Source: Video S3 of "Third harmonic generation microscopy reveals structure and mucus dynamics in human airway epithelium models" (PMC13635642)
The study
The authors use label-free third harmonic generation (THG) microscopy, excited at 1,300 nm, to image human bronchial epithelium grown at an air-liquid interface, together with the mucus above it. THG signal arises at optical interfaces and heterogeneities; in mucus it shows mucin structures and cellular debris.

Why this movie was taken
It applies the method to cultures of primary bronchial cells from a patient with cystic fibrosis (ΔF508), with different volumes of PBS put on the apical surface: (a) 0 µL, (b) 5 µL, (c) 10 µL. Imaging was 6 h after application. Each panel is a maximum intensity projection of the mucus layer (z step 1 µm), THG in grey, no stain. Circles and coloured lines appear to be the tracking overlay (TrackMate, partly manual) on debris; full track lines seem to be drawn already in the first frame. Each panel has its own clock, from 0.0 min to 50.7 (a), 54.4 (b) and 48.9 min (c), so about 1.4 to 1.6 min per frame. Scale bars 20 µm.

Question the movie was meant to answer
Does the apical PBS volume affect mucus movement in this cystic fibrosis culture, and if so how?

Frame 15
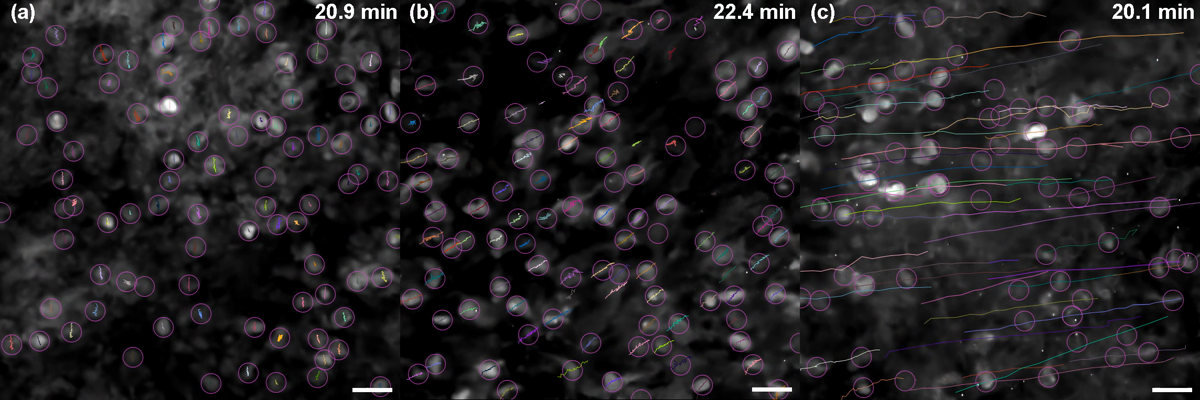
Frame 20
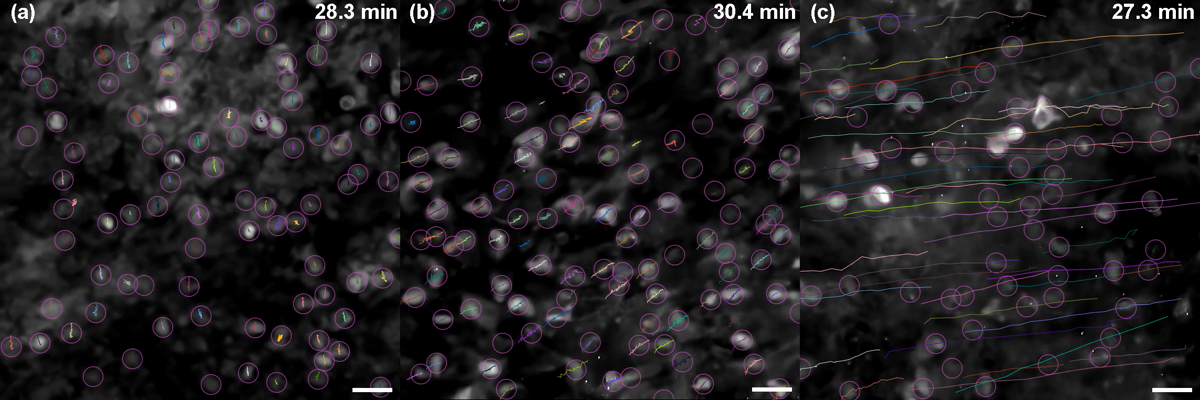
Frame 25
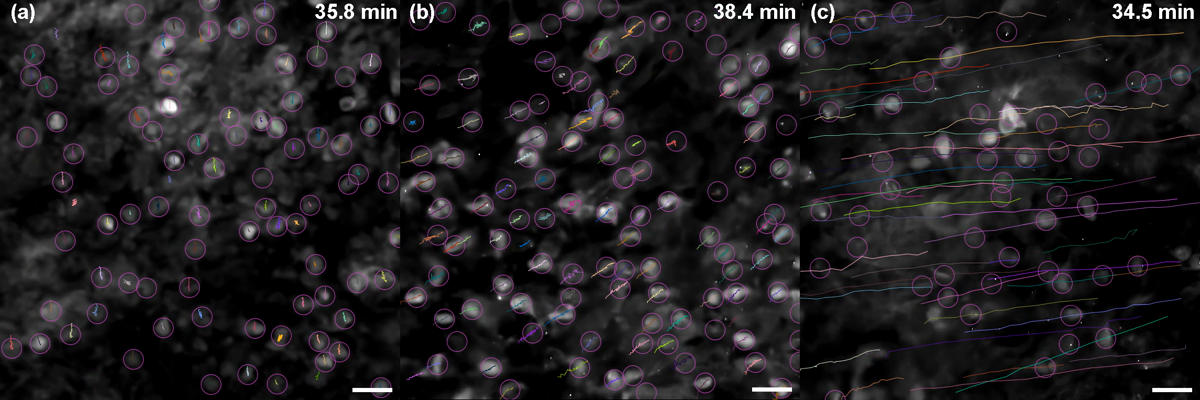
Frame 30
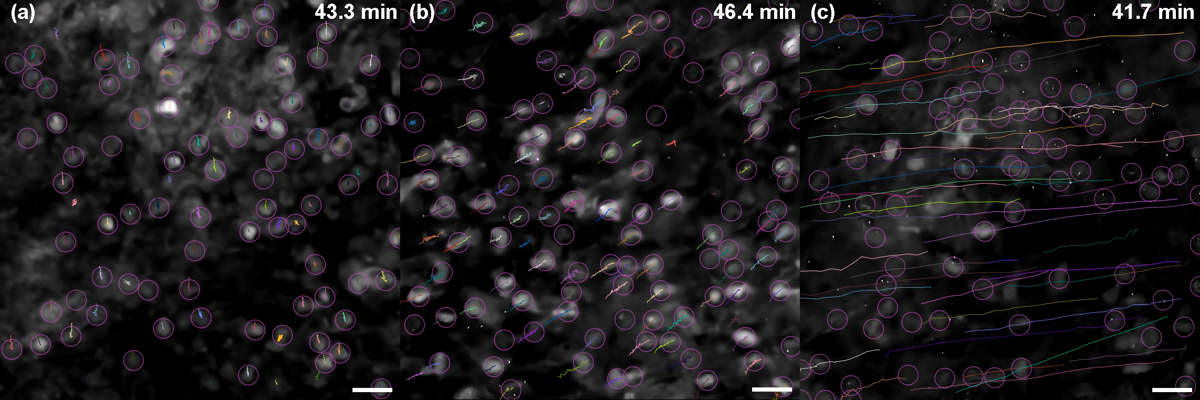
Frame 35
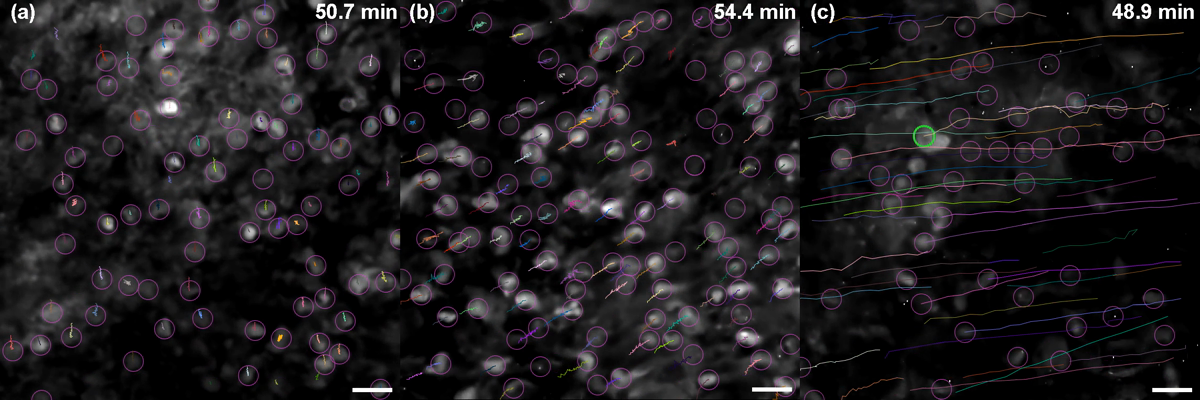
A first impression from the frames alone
Two nearly fixed bodies sit where the mucus haze persists, suggesting a local anchoring patch. Seen: the uncovered body stays within a few micrometres from about frame 18 to the end while bodies pass it at about 4 µm/min. A second, hazier rounded patch also holds nearly still, most clearly in frames 25-35. Diffuse haze remains around both after much of the opposite flank has emptied. Inference: anchorage may cluster in one zone some tens of micrometres wide instead of being spread evenly. That zone could be mucus still attached to secretory cells, a non-ciliated patch, or cells being extruded. The notes treat held bodies singly and do not link them to the retained haze.

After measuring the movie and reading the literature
Two slow mucus bodies, but no anchoring patch
In one watered cystic fibrosis airway culture two bodies lag or stay put while mucus streams past, but four other slow bodies lie elsewhere, three of them where the haze has gone, so a special patch that anchors bodies and haze together is not supported; the depth of the bodies was not recorded.

The test that would settle this, the depth of each body and the cells beneath it, cannot be run: the movie is a maximum projection of one field.

After 10 µL of saline, mucus in this cystic fibrosis culture moves leftward at about 4 µm/min. The first reader saw two nearly fixed bodies and proposed a patch that anchors them and keeps the haze.

The bodies are real. Body 1 forms a nearly vertical kymograph trace from about frame 10 while travellers cross it, moving 5.5 µm over frames 10-30. Body 2 was not fixed: it crept some 18 µm downstream and stalled only in the last frames.

The patch fails on two counts. First, four more bodies move at 0.7 µm/min or less, so only 2 of 6 slow bodies lie in the proposed zone. Three of the six are over 100 µm away where little haze remains: 2-8 grey levels against 30-38 at the original pair. Slow bodies do not need haze. A pair within 25 µm is expected by chance in 42-58% of fields with five or six sites. Second, haze around body 1 matches the transported position better in 14 of 14 frame pairs. Between the bodies the two are nearly equal, and at body 2 static is ahead in 8 of 14, which decides nothing. The haze edge beside body 2 retreats at bulk speed, 3.7 µm/min, though other rows are irregular.

The simplest reading is shear with height. In Video S1 displacement rises from about 0 px at 55 µm to 20-24 px at 85 µm, and Video S2 shows static traces just above the epithelium. The paper reports this gradient. Both movies come from one non-CF culture, so applying it here is inference. Fading of overlying signal, fourfold in mean brightness, would help low bodies show late.

Three results sit badly with that reading. Body 1 is closer to stopped than the other five, so attachment of that single body stays open. The slow bodies fall into two groups, and grouping beyond the pair statistic was not tested. Static texture exceeds moving texture at lower right, in 10 of 14 pairs.

Holding of mucus by goblet-cell MUC5AC is already proposed in pig airways, for strands and bundles. The text and supplement read do not mention held bodies in Video S3; Figure 4 itself could not be opened. What is left as new is small: one field of one CF culture with six slow bodies, one almost stopped, cause untested.

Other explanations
(1) Local anchoring patch that also retains haze, about 10%. For: two bodies 25 µm apart in lasting haze; static texture at body 2 is about equal to moving texture. Against: body 2 moved about 18 µm; body 1's surroundings move (0/14); 3 of 6 slow bodies lie 100+ µm away with almost no haze. A pair within 25 µm arises by chance in 42% of fields with five sites, 58% with six. 
(2) Slow zones without retained haze (two groups over slower or non-ciliated cells), about 10%. For: R1, R2 and R3 lie 15-20 µm from their neighbours, and lower right has more static than moving texture (+0.18). Grouping beyond the pair statistic was not tested. 
(3) Tethering of individual bodies by mucin or cell adhesion, about 15%, mainly body 1. Against: no thread or recoil seen. 
(4) Epithelial structure entering the projection by z shift, about 5%. For: fourfold dimming. Against: body 1 stays compact, body 2 drifts. 
(5) Overlay or hot-pixel artefact: rejected for the six bodies, which persist after overlay removal.

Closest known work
Nearest: PMC13635642 (opened, source): slow debris near the epithelium beneath faster mucus, depth known; differs in being a non-CF donor. What is left as new is only that a rehydrated CF field also has slow bodies, one almost stopped, with depth unknown. 
PMC5596833 (passages opened): piglet trachea, bundles slower than liquid and suggested held at multiple sites by goblet-cell MUC5AC; gland bundles, not debris in culture. 
PMC8620232 (passages opened): attach/detach movement, bundles immobile in newborn CF piglets. 
PMC10661087 (passages opened): model of strands sticking to goblet cells. 
PMC9060506 (passages opened): CF pig strands held at gland ducts, with recoil; no recoil seen here.

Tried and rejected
Haze as evidence of anchoring: rejected around body 1, undecided at body 2. Two-body closeness as evidence of clustering: within chance once the other slow sites are counted. Block flow alone was insufficient because bright bodies can dominate a block, so bodies were masked. The opposite-direction null was not clean: it mostly re-found edges of static bodies; the far null gave 0 hits. Persistence maps in S5a and S6b caught overlay and text, so not used.

